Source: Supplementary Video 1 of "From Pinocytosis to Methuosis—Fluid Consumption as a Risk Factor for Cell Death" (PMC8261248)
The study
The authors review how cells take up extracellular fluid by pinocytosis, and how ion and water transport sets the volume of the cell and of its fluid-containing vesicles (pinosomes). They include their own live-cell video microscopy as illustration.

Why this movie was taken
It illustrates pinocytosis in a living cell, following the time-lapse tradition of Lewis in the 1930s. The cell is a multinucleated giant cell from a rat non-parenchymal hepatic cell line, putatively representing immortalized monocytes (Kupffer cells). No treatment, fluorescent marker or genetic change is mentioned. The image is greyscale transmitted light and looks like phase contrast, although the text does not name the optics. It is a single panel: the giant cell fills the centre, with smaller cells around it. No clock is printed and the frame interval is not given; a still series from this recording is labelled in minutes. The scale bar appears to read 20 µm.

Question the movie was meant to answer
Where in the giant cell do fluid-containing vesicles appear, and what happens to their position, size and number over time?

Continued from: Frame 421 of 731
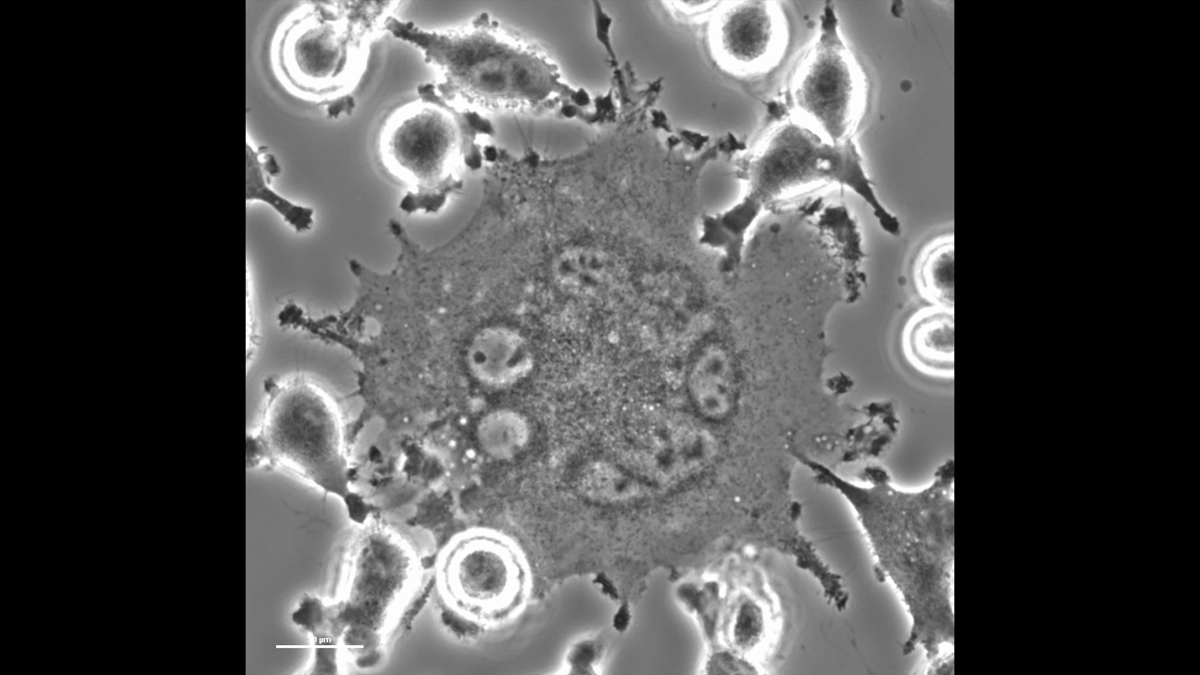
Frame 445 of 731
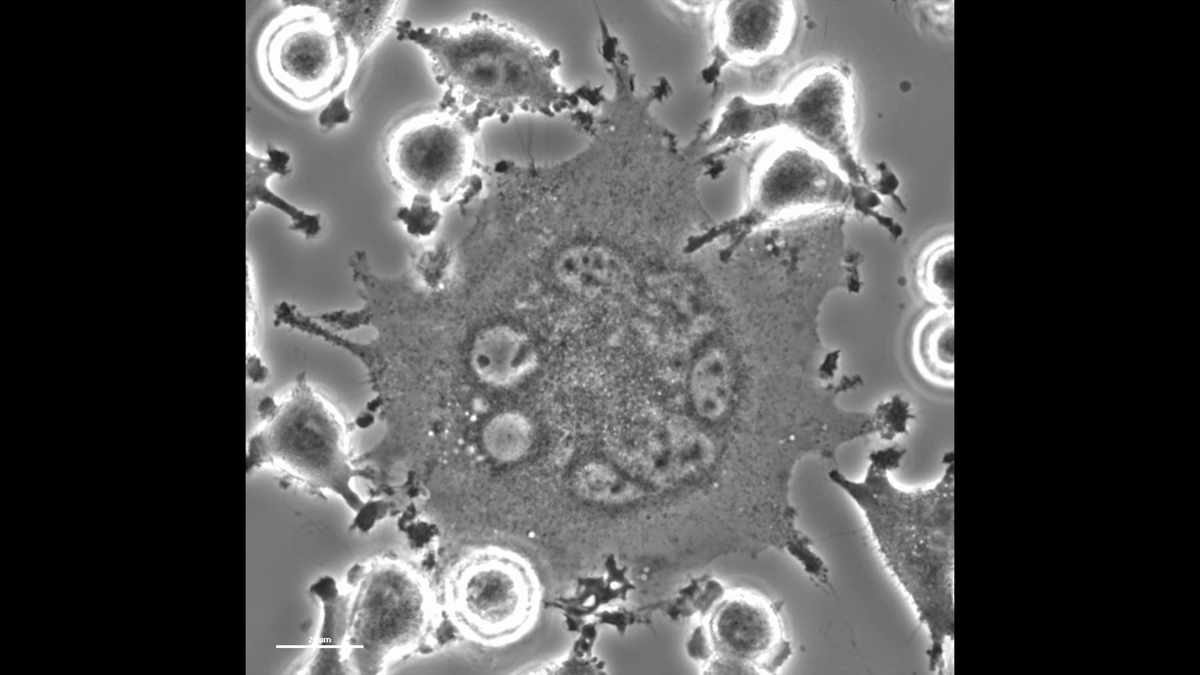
The giant cell moves its fluid uptake to other sectors, while its lower-left hotspot goes quiet. The pocketed ruffle field there breaks up by about frame 433 and leaves a mostly smooth sheet with scattered small spheres. With no visible new supply, the two bright spheres beside the lower-left nucleus persist to about frame 437, then dwindle to specks, again fitting ion and water loss.

On the upper right, a full uptake cycle runs close to an overlapping neighbour. A small dark tuft at frame 421 enlarges into a ruffle, curls into a ring around a pale centre by frame 437, then tightens around a bright, roughly 2 µm vesicle by frame 441. The actin-rich wall has largely dispersed by now, exposing small spheres, as expected after a cup seals.

A ruffling lamella fills the lower arcs from frame 425 onward. On the lower right, the lamella narrows into an arm as the neighbour's process withdraws, though which change drives the other is unclear.

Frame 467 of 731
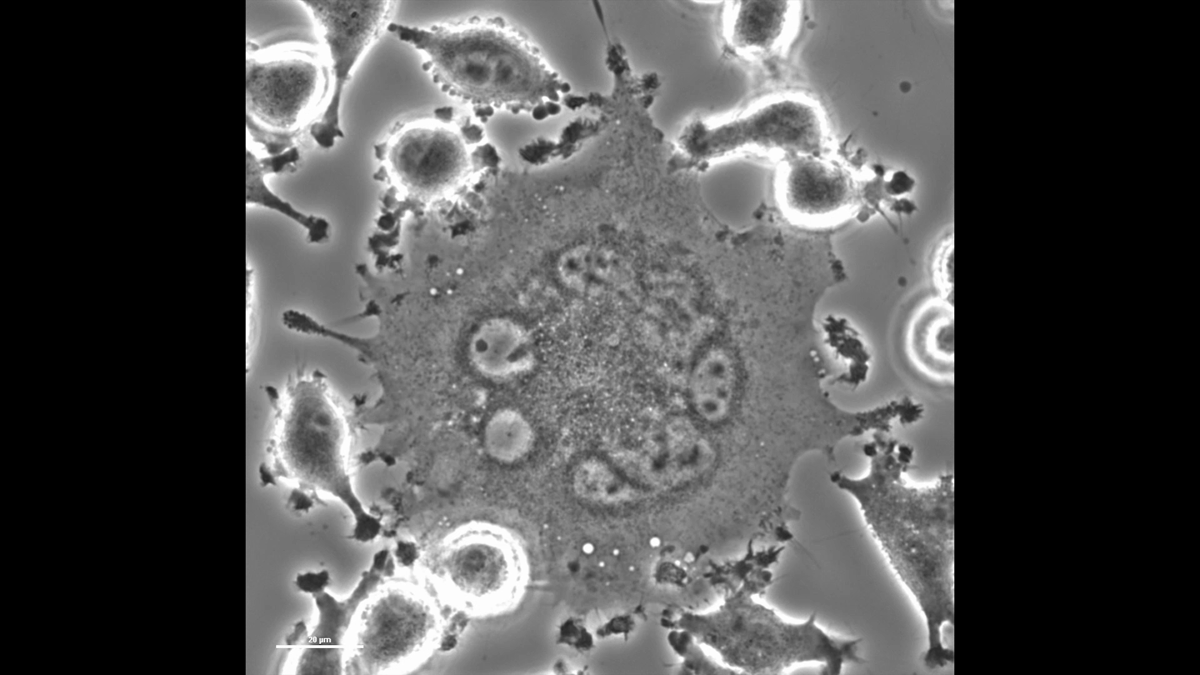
The giant cell turns a single lower-margin ruffle into both uptake and spreading. Pale pockets enclosed by the ruffle at frame 445 round up into spheres among its remnants by frame 452. By frame 456 they form a row behind the ruffle line, then brighten and become compact as they travel a further 4–6 µm inward. Dark tufts stay at the outer edge as the lamella advances, so the actin probably splits between retrograde flow and protrusion. Two spheres of about 2.5 µm remain with smaller companions, again fitting several pockets sealed from one ruffle, as reported in other macrophages [PMC8355319].

Smaller groups arise near the upper-left margin, as a ruffle by a neighbour gives way to three spheres, and on the right, where small spheres appear inside an enlarging ruffle by frame 463. A ruffle also advances across the upper concave arc.

At the upper right, the neighbour withdraws its arm and the earlier cup's small vesicles fade without a large successor. The lower-left hotspot remains quiet, so uptake keeps shifting between sectors.

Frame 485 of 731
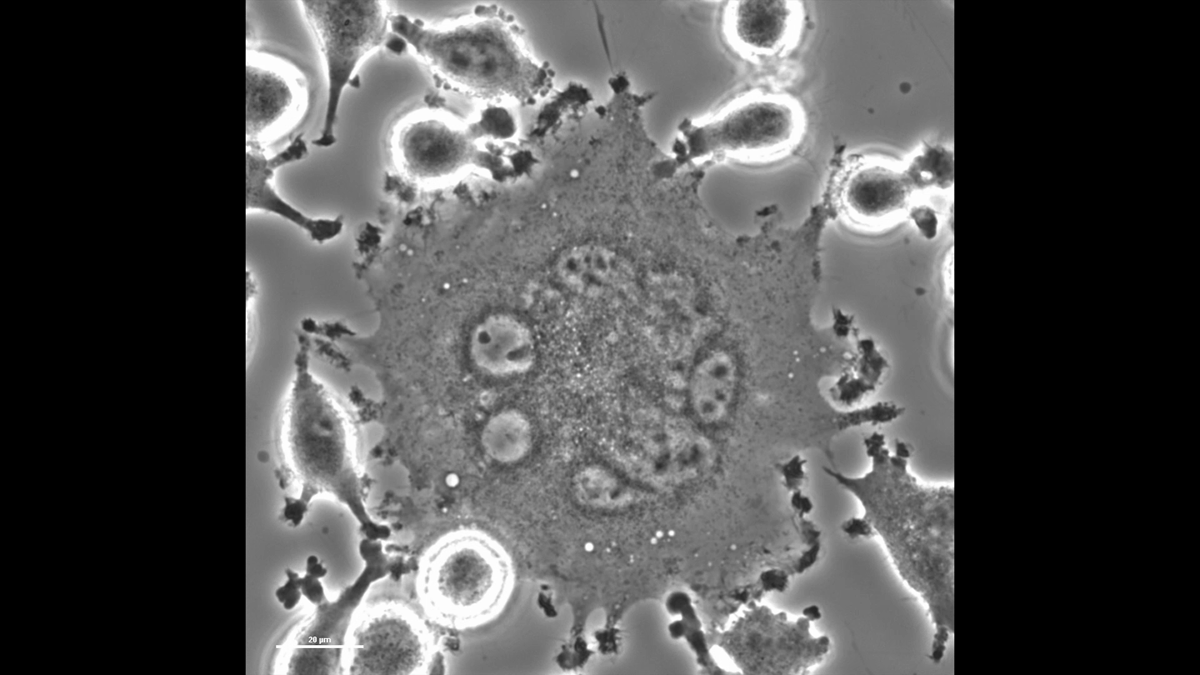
The giant cell reactivates its lower-left hotspot after a quiet spell and completes a whole uptake cycle there within about 12 frames. A ruffle appears inside the margin at frame 473, closes into a tight dark ring by frame 479, and surrounds a bright sphere at frame 482. By now the wall has dispersed, leaving a roughly 3 µm vesicle that probably carries the product of a single sealed cup. Its return suggests this patch stays primed for actin assembly, though what triggers each burst is unknown.

Near the lower margin, the earlier pair shrinks with little travel, and small spheres from the adjacent ruffle move in beside the right-hand one without forming a large successor. On the right, early small vesicles move inward a few micrometres while the same ruffle forms new pale pockets behind them.

Ruffle-edged lamellae fill the upper-left and lower-right arcs, the upper one followed by a new 2 µm vesicle, while the lower margin retracts between tethers.

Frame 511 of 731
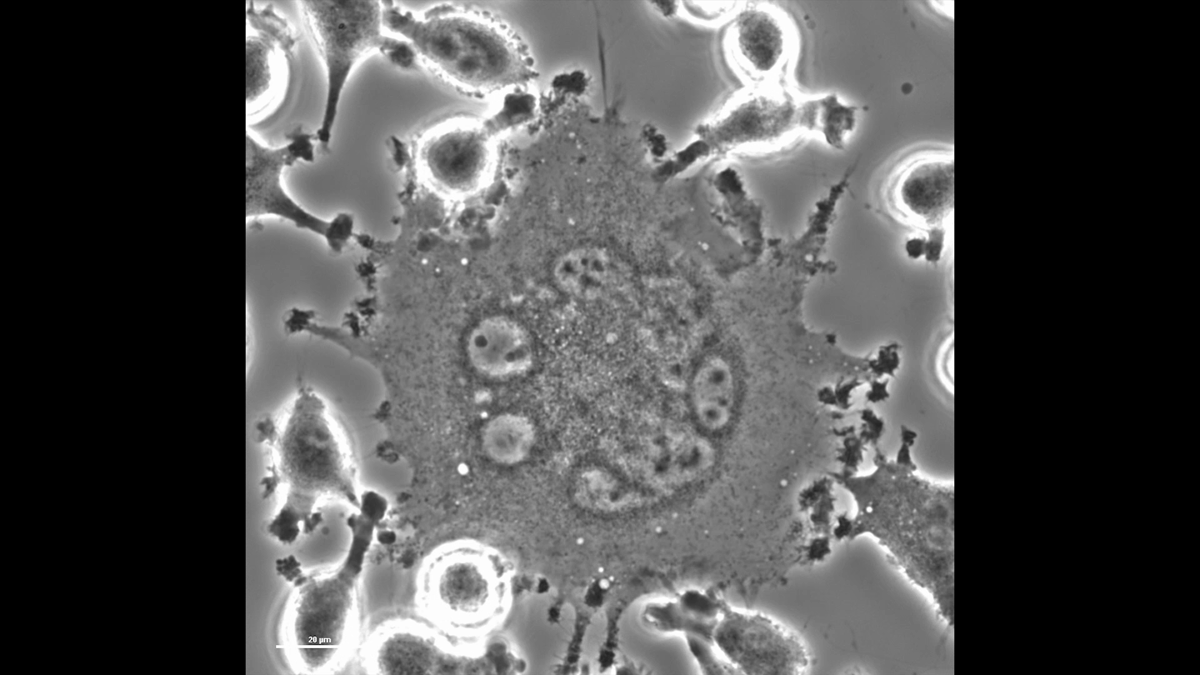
The giant cell is filling its upper-right arc, where ruffling turns from slow build-up into rapid spreading. A tuft appears beside the neighbour's arm at frame 494 and thickens until frame 507; then a granule-poor lamella advances roughly 10 µm by now. Its sparse granules suggest actin-rich cortex spreads ahead of organelles. Two small spheres already lie behind its ruffled front, so some fluid was probably trapped as the membrane advanced.

At the lower margin, a ring at frame 494 flattens by frame 498 and breaks up. A bright, roughly 2 µm sphere with smaller companions now sits beside the ruffle remnants near the tethers, probably the product of that ring or of the ruffle that replaced it. By the upper-left margin, a cluster at frame 489 rounds up into two compact spheres.

The hotspot's vesicle moves about 3–4 µm inward but shrinks only from 3 to 2.5 µm, whereas the older lower-margin group dwindles further. Vesicles therefore lose volume at different rates, perhaps reflecting size, membrane transporters or fresh fusion.

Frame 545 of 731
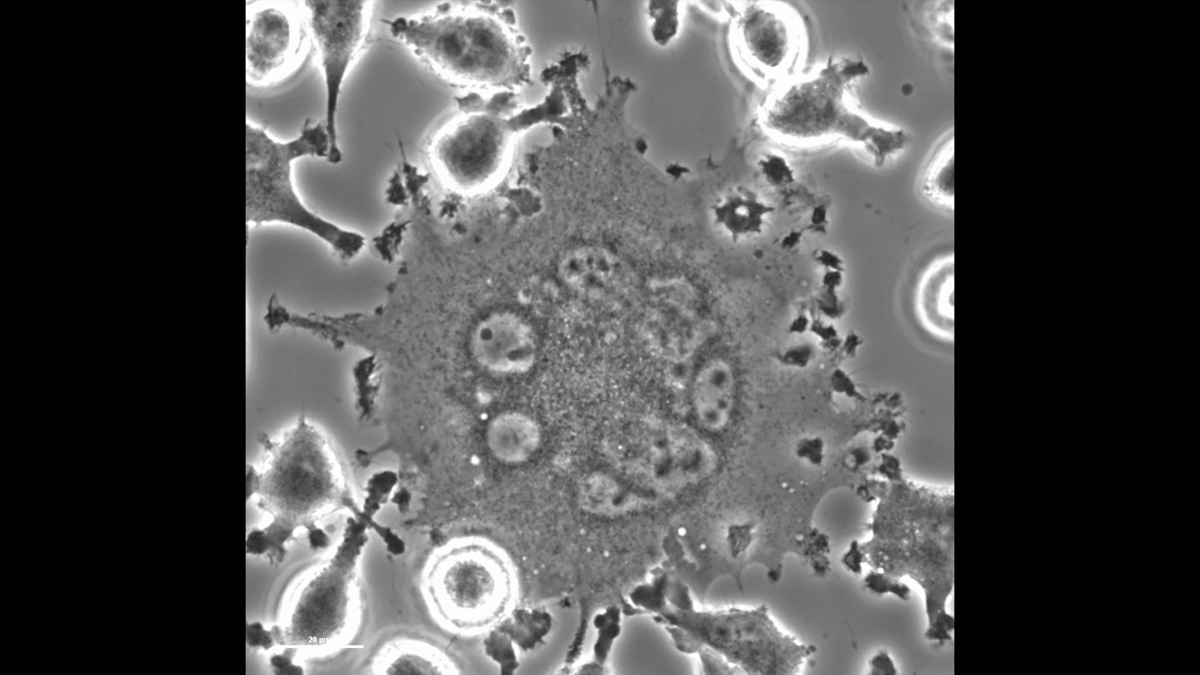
The giant cell swings its ruffling to the right side, where spreading and uptake advance together. The upper-right arm is absorbed into a lamella that fills the neighbouring arc between frames 534 and 545. Dark tufts now line its margin, and farther in a spiky ruffle surrounds a bright, fluid-like centre, probably a cup closing or just closed on the upper surface. Near the upper arc, a neighbour withdraws its overlapping arm by frame 534 and tufts appear along the exposed edge, but contact release is only a possible trigger.

A lower-margin ring at frame 528 tightens by 534 and gives way to a roughly 2.5–3 µm sphere by 539, which has moved about 3 µm inward and shrunk slightly. The older lower-margin vesicle also travels inward.

By contrast, the small lower-left ring becomes a tuft and disappears without an obvious large vesicle, so ring formation does not guarantee uptake. The hotspot's earlier sphere shrinks to about 2 µm with little net travel, again consistent with water following exported ions.

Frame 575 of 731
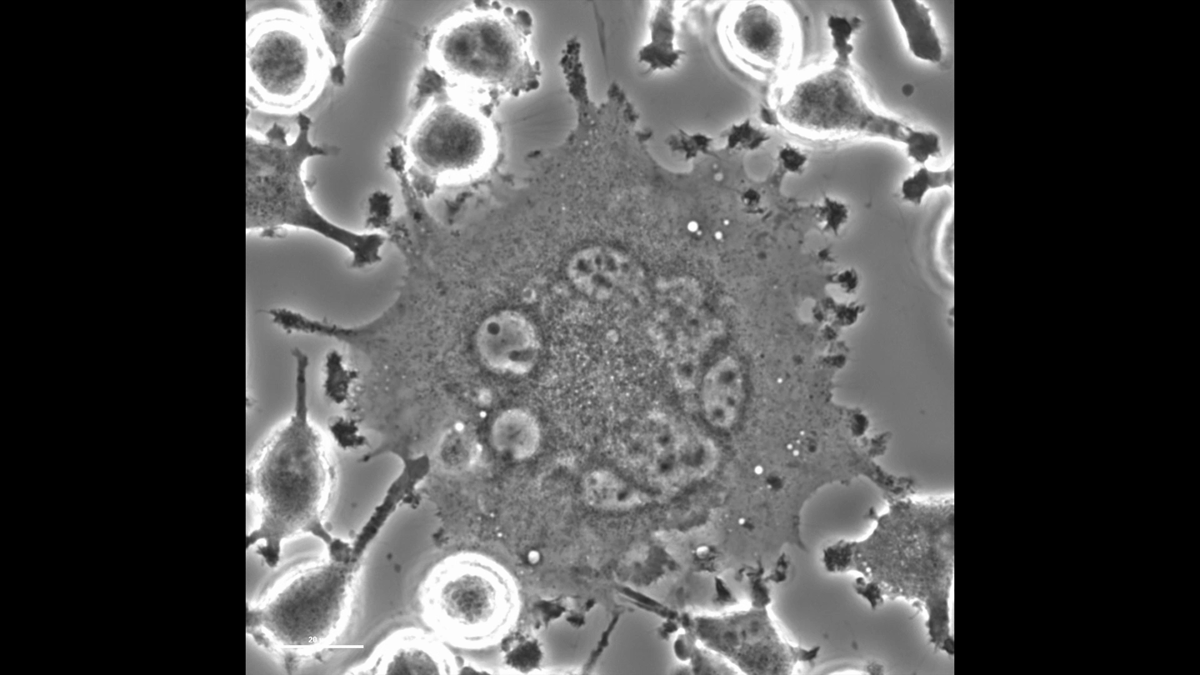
The giant cell completes three uptake cycles around its rim, and the upper-right spiky ruffle proves to be a productive cup. Its wall opens by frame 555, revealing a bright sphere and a pale companion. The largest sphere then compacts from about 3.5 to 2.5 µm, travelling inward quickly at first and barely after frame 570. The ruffle shifts outward to the margin, so actin and cargo separate here, probably because the remaining actin drives protrusion while the vesicle leaves by inward flow or motor transport.

On the lower right, a ring at frames 565–570 gives way to a bright sphere beside its remnant. Near the lower-left margin, another is replaced in place by a pale, roughly 3 µm vesicle, probably too new to have concentrated. The ring beside the lower-left nucleus instead broadens into a pale, partitioned patch, perhaps several pockets not yet sealed.

The left edge loses tufts and retracts into a smooth arc between tethers, again pairing local withdrawal with activity elsewhere.

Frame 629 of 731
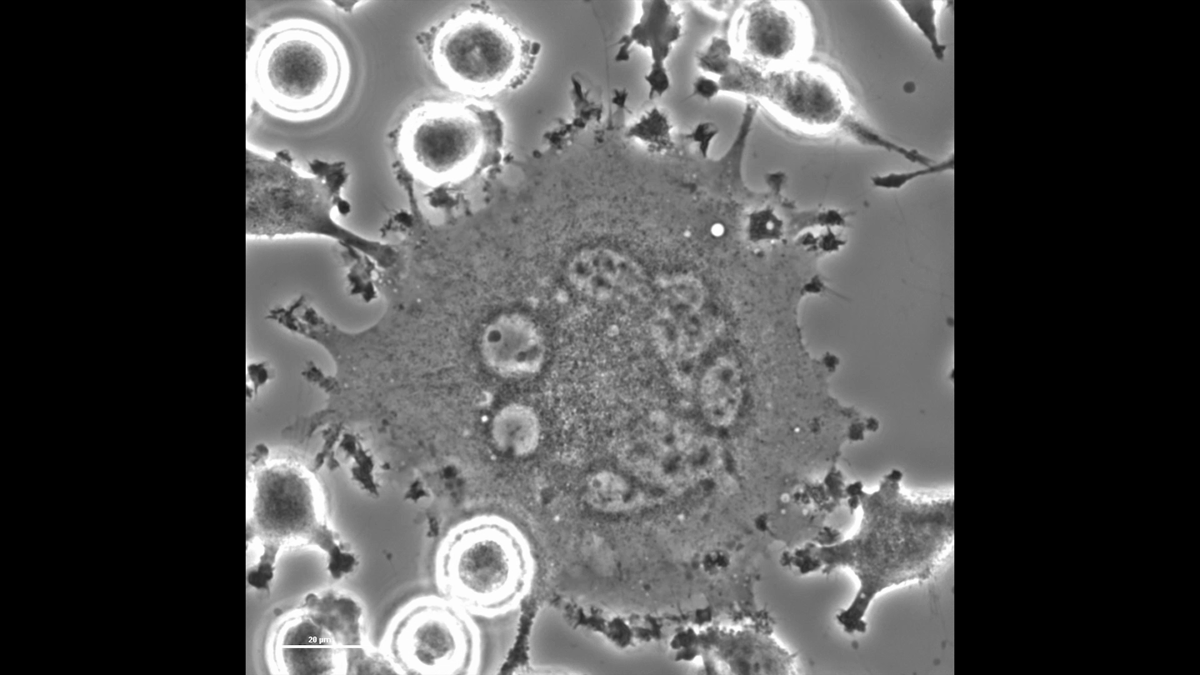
The giant cell converts the partitioned patch beside its lower-left nucleus into several pinosomes, supporting my guess of separate pockets: by frame 584 a group of small, bright spheres replaces it, then dwindles to one bright sphere and specks. The pale vesicle near the lower-left margin turns compact and bright by frame 584, then travels roughly 10 µm inward and shrinks to a speck, as expected if solutes leave and water follows. A vesicle from a lower-margin ruffle runs the same course more slowly, still about 2 µm at frame 605.

Between these uptake sites, folds below the lower nuclei travel to the lower margin by about frame 583, where ruffles thicken, and others flank the lower-right nucleus around frames 587–601. No clear vesicles follow them, so this is probably another dorsal wave that feeds the edge.

On the upper right, a ring with a pale centre at frame 611 gives way by frame 620 to a bright sphere of about 3 µm, which lies some 7 µm inward of the ring site by now. A new spiky ruffle already encloses a bright centre farther out, so this sector also behaves as a hotspot.

A neighbour detaches its arm from the lower-left margin between frames 593 and 602. Ruffles then line that edge as the lamella advances, possibly because contact or tension was released, while the right edge retracts into smooth arcs.

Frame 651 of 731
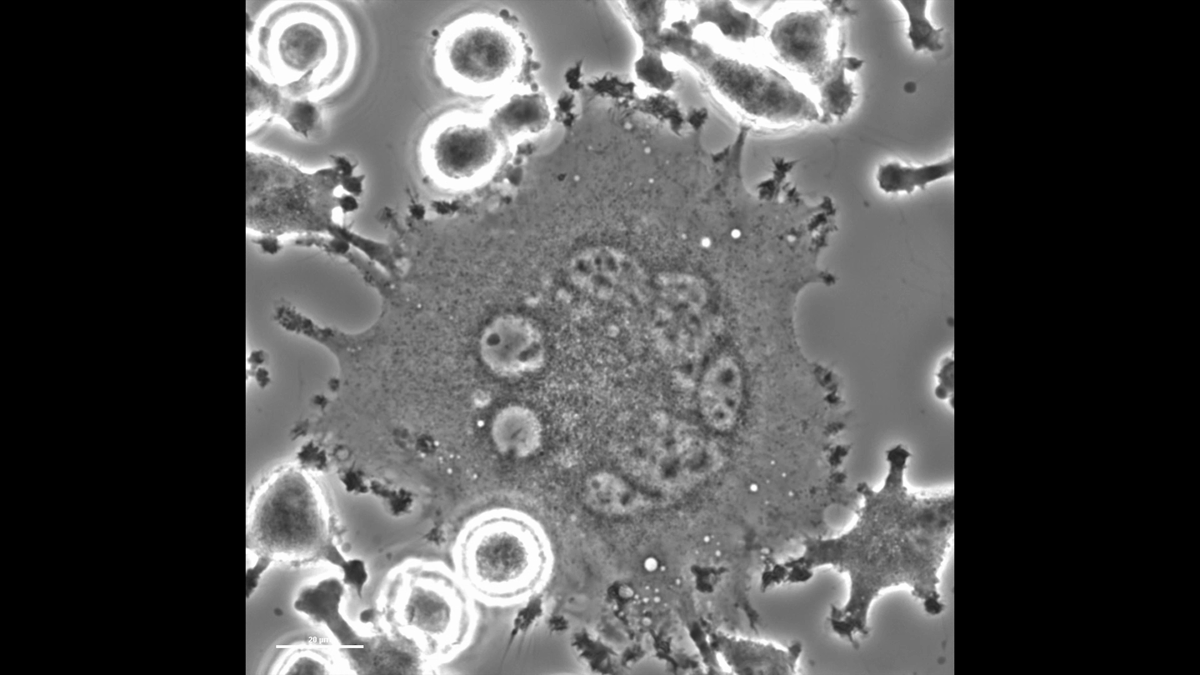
The giant cell produces its largest visible burst of pinosomes in several intervals, from one ruffle inside the lower margin. The ruffle becomes a partitioned ring by frame 640, reveals a large pale vesicle by frame 644 and crowds with pale spheres by frame 647. By now most of its wall has dispersed, leaving a bright, roughly 3 µm sphere among many smaller ones, so several pockets probably sealed at slightly different times. Some may since have fused or begun concentrating.

On the upper right, the spiky ruffle shifts to the margin while a pale vesicle appears inward of it by frame 640, then compacts to about 2 µm as it moves inward. The older sphere beside it also shrinks without merging, again consistent with ion and water loss. By contrast, the lower-left ring broadens at frame 644, then collapses to ruffle remnants and specks.

The upper lamella advances about 8 µm, mostly by frame 640, carrying ruffles at its edge and leaving small vesicles behind, another coupling of spreading with modest uptake.

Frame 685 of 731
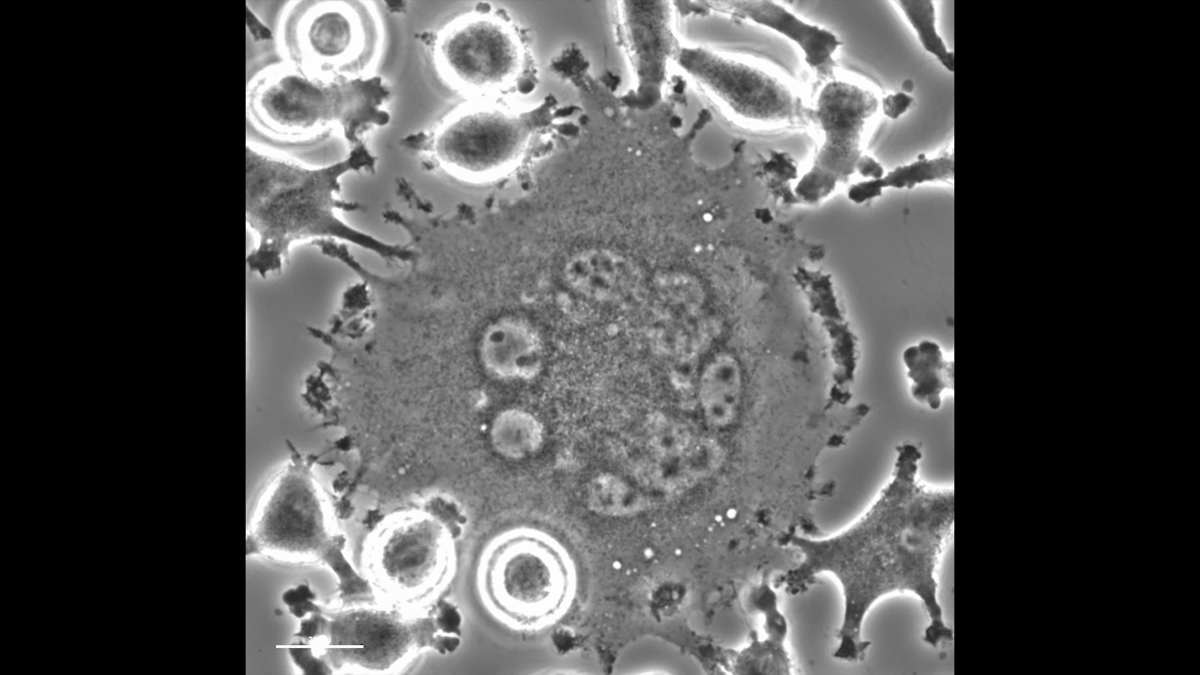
The giant cell coalesces fluid into fewer, more compact pinosomes while starting new uptake elsewhere. The lower-left ring I described as collapsing to specks was not barren: four small spheres cluster at its remnant by frame 657, one remains by 662, and it fades by 674, probably through fusion followed by water loss. The lower-margin crowd likewise thins to a few spheres; the largest shrinks from about 3 to 2 µm as it moves a few micrometres inward, while a pale companion becomes compact by frame 668.

On the lower right, a ruffle at frame 657 leaves a row of spheres by 674, then one of about 2.5 µm with small companions. The upper-right hotspot yields another sphere beside a ruffle at frame 668, while its older pair dwindles.

A ruffle-fronted, granule-poor lamella fills the right arc, mostly after frame 674, and the left arcs fill too. Below, the edge retracts between tethers as a new ring encloses pale pockets, not visibly sealed.

